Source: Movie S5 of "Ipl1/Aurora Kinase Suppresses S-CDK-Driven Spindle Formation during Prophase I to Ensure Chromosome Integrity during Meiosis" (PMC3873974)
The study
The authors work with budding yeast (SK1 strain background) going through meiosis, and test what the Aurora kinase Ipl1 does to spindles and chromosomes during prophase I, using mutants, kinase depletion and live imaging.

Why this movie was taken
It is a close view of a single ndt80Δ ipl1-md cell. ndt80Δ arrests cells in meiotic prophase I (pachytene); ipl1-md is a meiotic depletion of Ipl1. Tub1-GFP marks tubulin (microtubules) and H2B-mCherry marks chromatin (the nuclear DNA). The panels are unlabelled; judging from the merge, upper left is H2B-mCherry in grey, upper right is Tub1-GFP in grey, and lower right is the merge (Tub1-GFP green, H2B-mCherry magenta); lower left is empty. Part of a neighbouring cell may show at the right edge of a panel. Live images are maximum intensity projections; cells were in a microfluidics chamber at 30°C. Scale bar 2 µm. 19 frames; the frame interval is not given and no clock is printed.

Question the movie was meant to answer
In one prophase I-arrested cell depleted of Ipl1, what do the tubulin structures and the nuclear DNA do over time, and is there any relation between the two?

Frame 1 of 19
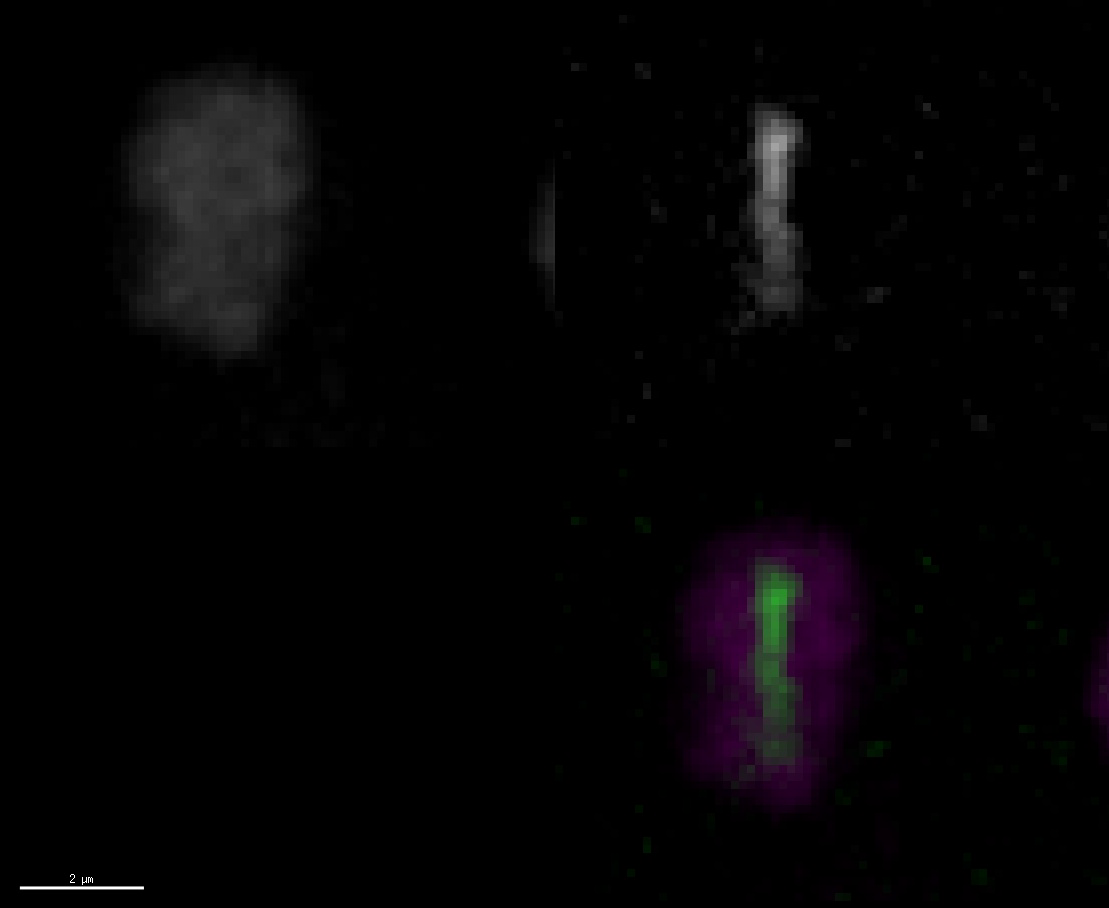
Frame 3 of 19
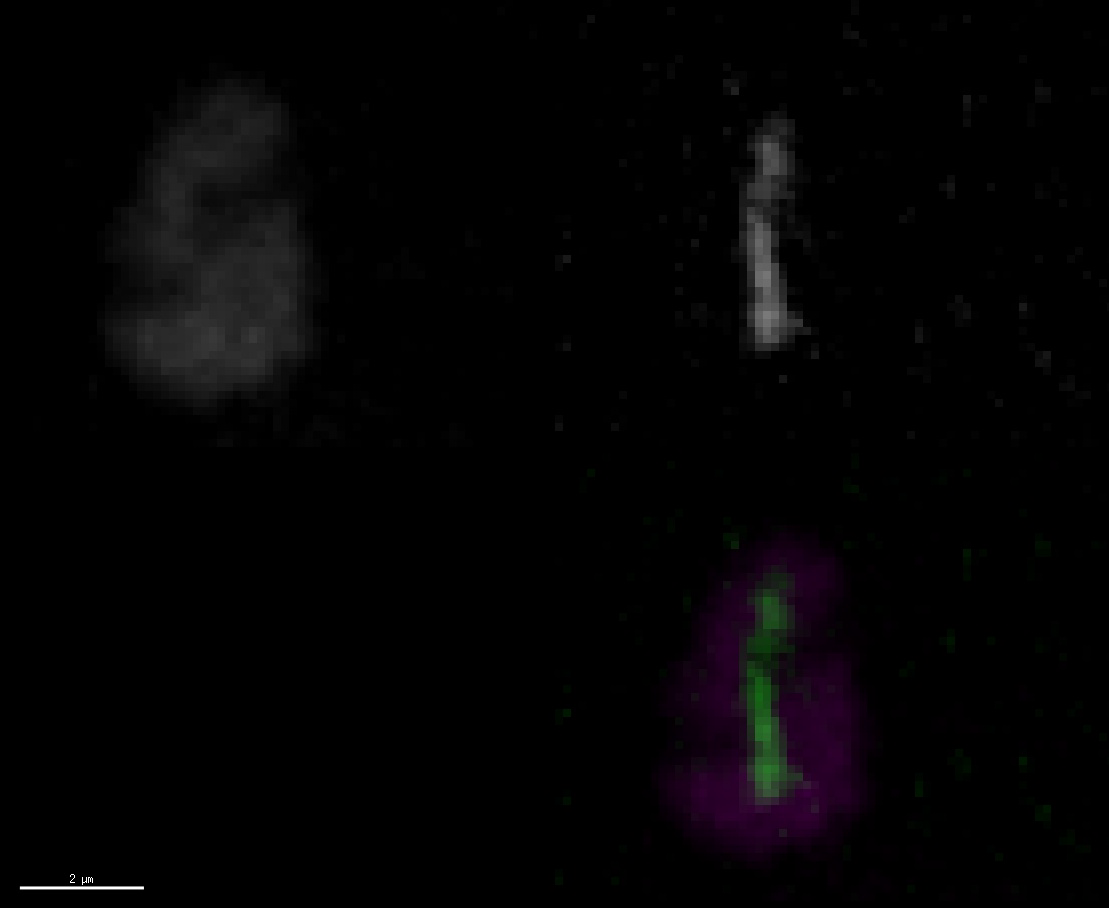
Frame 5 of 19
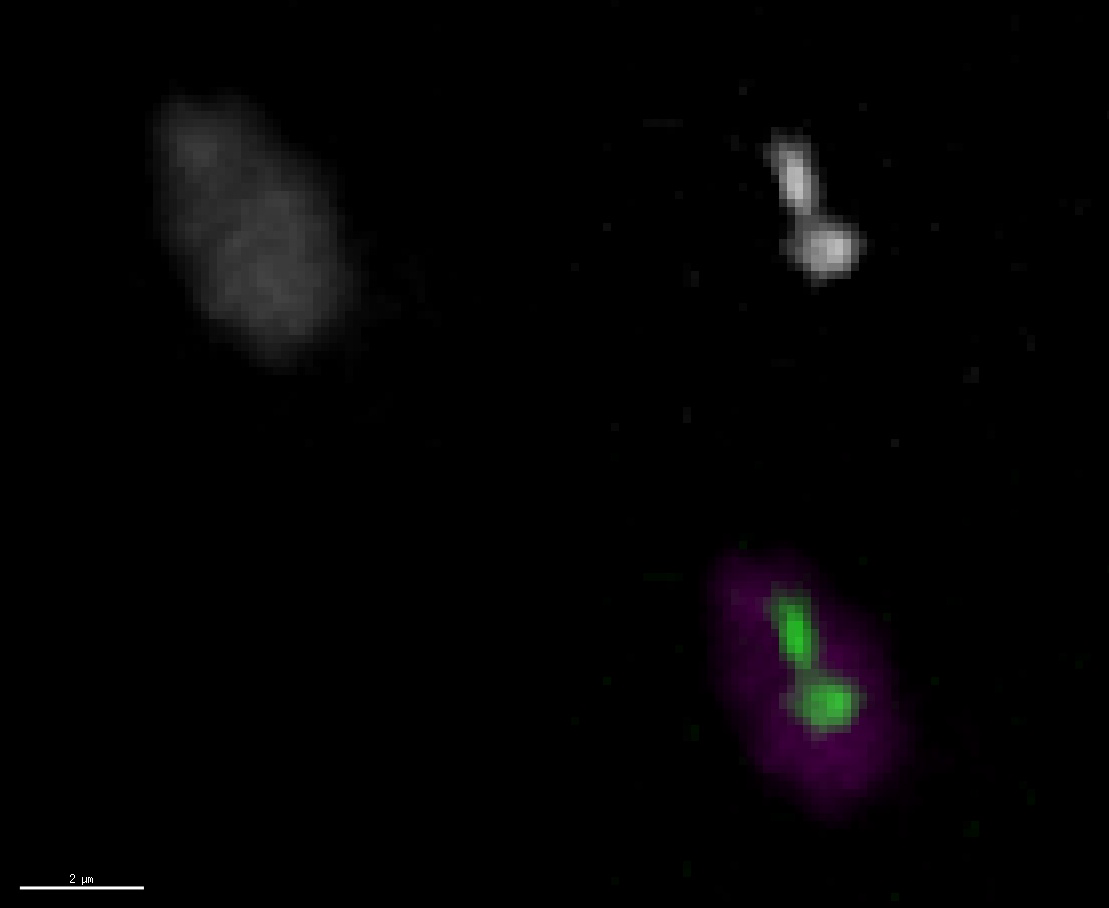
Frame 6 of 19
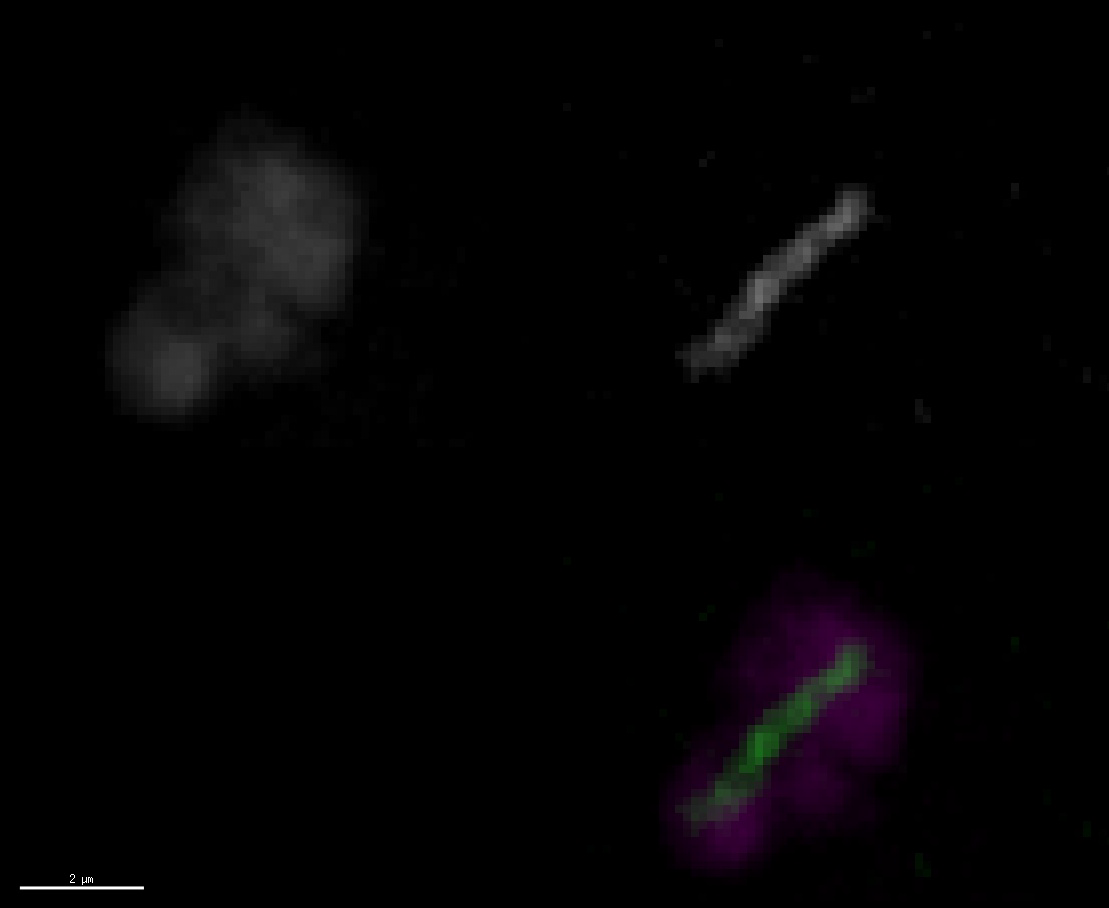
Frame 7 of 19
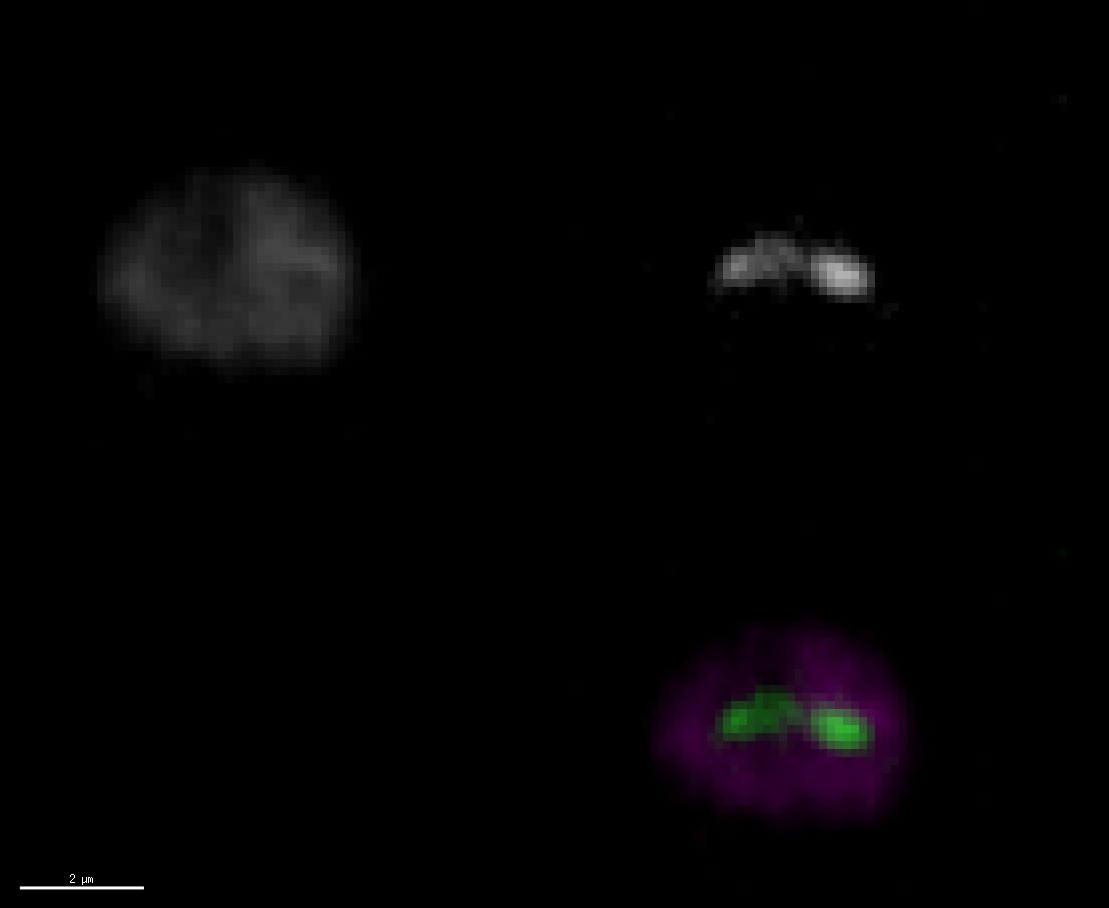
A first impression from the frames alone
A prophase-arrested cell repeatedly extends and collapses a spindle-like array. Frames: the array is about 4 µm long at frames 4, 6, 9, 14 and 16 and 4.4 µm at 18. It shortens abruptly at 5, 7, 10, 17 and 19 and re-extends each time except after 19, where the movie ends. Knowledge: without Ndt80 the M-phase cyclins that normally build the meiosis I spindle are largely missing, and duplicated pole bodies should stay side by side. Inference: another kinase activity still present in prophase, such as S-phase cyclin (Clb5/Clb6)-CDK, may separate the poles once Ipl1 is gone but fail to stabilise the spindle, so it neither matures nor is abandoned.

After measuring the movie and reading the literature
Prophase-arrested spindle appears to lengthen and shorten repeatedly
In a yeast cell held before its first meiotic division and lacking the kinase Ipl1, the spindle looks as if it stretches and collapses again and again; the source paper already says this of the same cell, and some of the apparent shortening in these flattened images may be the nucleus turning on end.

Budding yeast without Ndt80 should wait in meiotic prophase with two spindle pole bodies side by side. In this cell, which also lacks the Aurora kinase Ipl1, a bar of tubulin is always present and its apparent length changes repeatedly. Every frame was measured: about 3.6-4.1 µm at frames 4, 6, 9, 14, 16 and 18, and 2.5, 2.5, 1.8, 1.8 and 2.6 µm at frames 5, 7, 10, 17 and 19. Four of four shortenings that can be followed re-extend. Frames are 10 min apart (Fig. 3C).

True three-dimensional length, pole position and the cause cannot be tested in these projected movies.

The behaviour recurs when Ipl1 is missing. In Movie S4, 5 of 30 tracked ndt80Δ ipl1-md cells go from long to short to long, after checking six automatic calls by eye and rejecting one; an earlier, looser count of 11 is withdrawn. In the ndt80Δ control, 0 of 31 do. The dmc1Δ ipl1-md cell of Movie S8 also cycles, but in Movie S7 only 1 of 23 tracks was flagged, unverified. In the dmc1Δ control one of 7 tracks was flagged, and it is a pair of round dots, not a bar.

Some of the shortening may be tilt. The bar's in-plane angle is random from frame to frame, and in the three shortest frames the nucleus is shorter (3.9 against 5.1 µm) but no wider, as a tilted nucleus would look. Against tilt as the whole story, a rigid randomly oriented bar fits poorly (p = 0.02, 19 frames of one cell), several arrays are kinked, and one Movie S4 cell stays compact for five frames in a row between long phases. Nuclear volume in seven Movie S4 cells gave a mixed answer. I infer that true length change contributes substantially (0.75) and tilt also contributes.

The source paper already reports the finding, for this same cell: 'several cycles of elongation-collapse', coordinated with nuclear separation and relapse. It also tests the reader's proposed kinase: spindles vanish without Clb5 and Clb6 in dmc1Δ ipl1-md, and fall from 21% to 3% when Cdc28 is inhibited in ndt80Δ ipl1-md. Those experiments explain why a spindle forms. Why it collapses is only discussed, so the interpretation is partly supported.

What remains is a caution about projection, not new biology.

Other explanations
1. Mostly projection: a nearly constant spindle in an elongated nucleus turning out of plane. For: random in-plane angle; unchanged nuclear short axis in the shortest frames; rigid tilt predicts the nuclear long axis within about 0.4 µm in 16 of 19 frames. Against: poor KS fit, kinks, nuclear rounding in frames 12 and 19 (3.74/3.32, 3.85/3.24), multi-frame compact phases in other cells. Volume ratio short/long in 7 Movie S4 cells is 0.72-1.01: 3 cells near 0.98-1.01 (no tilt needed), 4 at 0.72-0.91 (tilt-like). As main cause in this cell 0.2; as a contributor 0.8.
2. Threshold or display artefact. Some effect exists: one Movie S4 'cycle' was a dim array. In the main cell long frames are the dimmest, the opposite bias. 0.02.
3. Poles stay adjacent and a bundle grows and shrinks. Not testable here (no pole marker); the authors' fixed-cell scoring of separated poles (Figs 4, 5, 8) argues against. 0.05.
4. Normal in ndt80Δ arrest. 0 of 31 control tracks cycle. Below 0.01.
5. Instability has other causes than kinase weakness: the authors name lack of anaphase stabilisers, inefficient kinetochore attachment, or joint molecules. Untested, and at least as likely as S-CDK weakness.

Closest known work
PMC3873974 (source, opened): same cell, same observation, same S-CDK explanation of spindle formation. Left over: only a caution about how much of the projected change is tilt, which the passages read do not discuss. The source cites earlier reports (its refs 23 and 24, the latter Kim et al.) of spindles in Ipl1-depleted ndt80Δ cells; not found by search, not opened. PMC8656277 (passages read): actin/telomere-led motion deforms the nucleus in normal meiotic prophase; it measured pole-body motion and reports that whole-nucleus movement contributes little to directed telomere motion, over seconds; no spindle, no Ipl1. Searches 28-31, 33, 34 gave nothing closer.

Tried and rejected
Repeated frames (none) and saturation (frame 11 only). First cycling count of 11 of 30: 4 of these were tracks with fewer than 3 long frames and one lacked a full long-short-long cycle; cut to 6, then to 5 by eye. Control exceptions: dying cell in Movie S3, pair of dots in Movie S6. Matching the main cell to a Movie S4 track (best r 0.32, not identified), so overlap between the main cell and the 30 cannot be excluded. Nuclear volume as a tilt test in 7 Movie S4 cells: mixed. A purely isotropic rigid rod: poor fit.

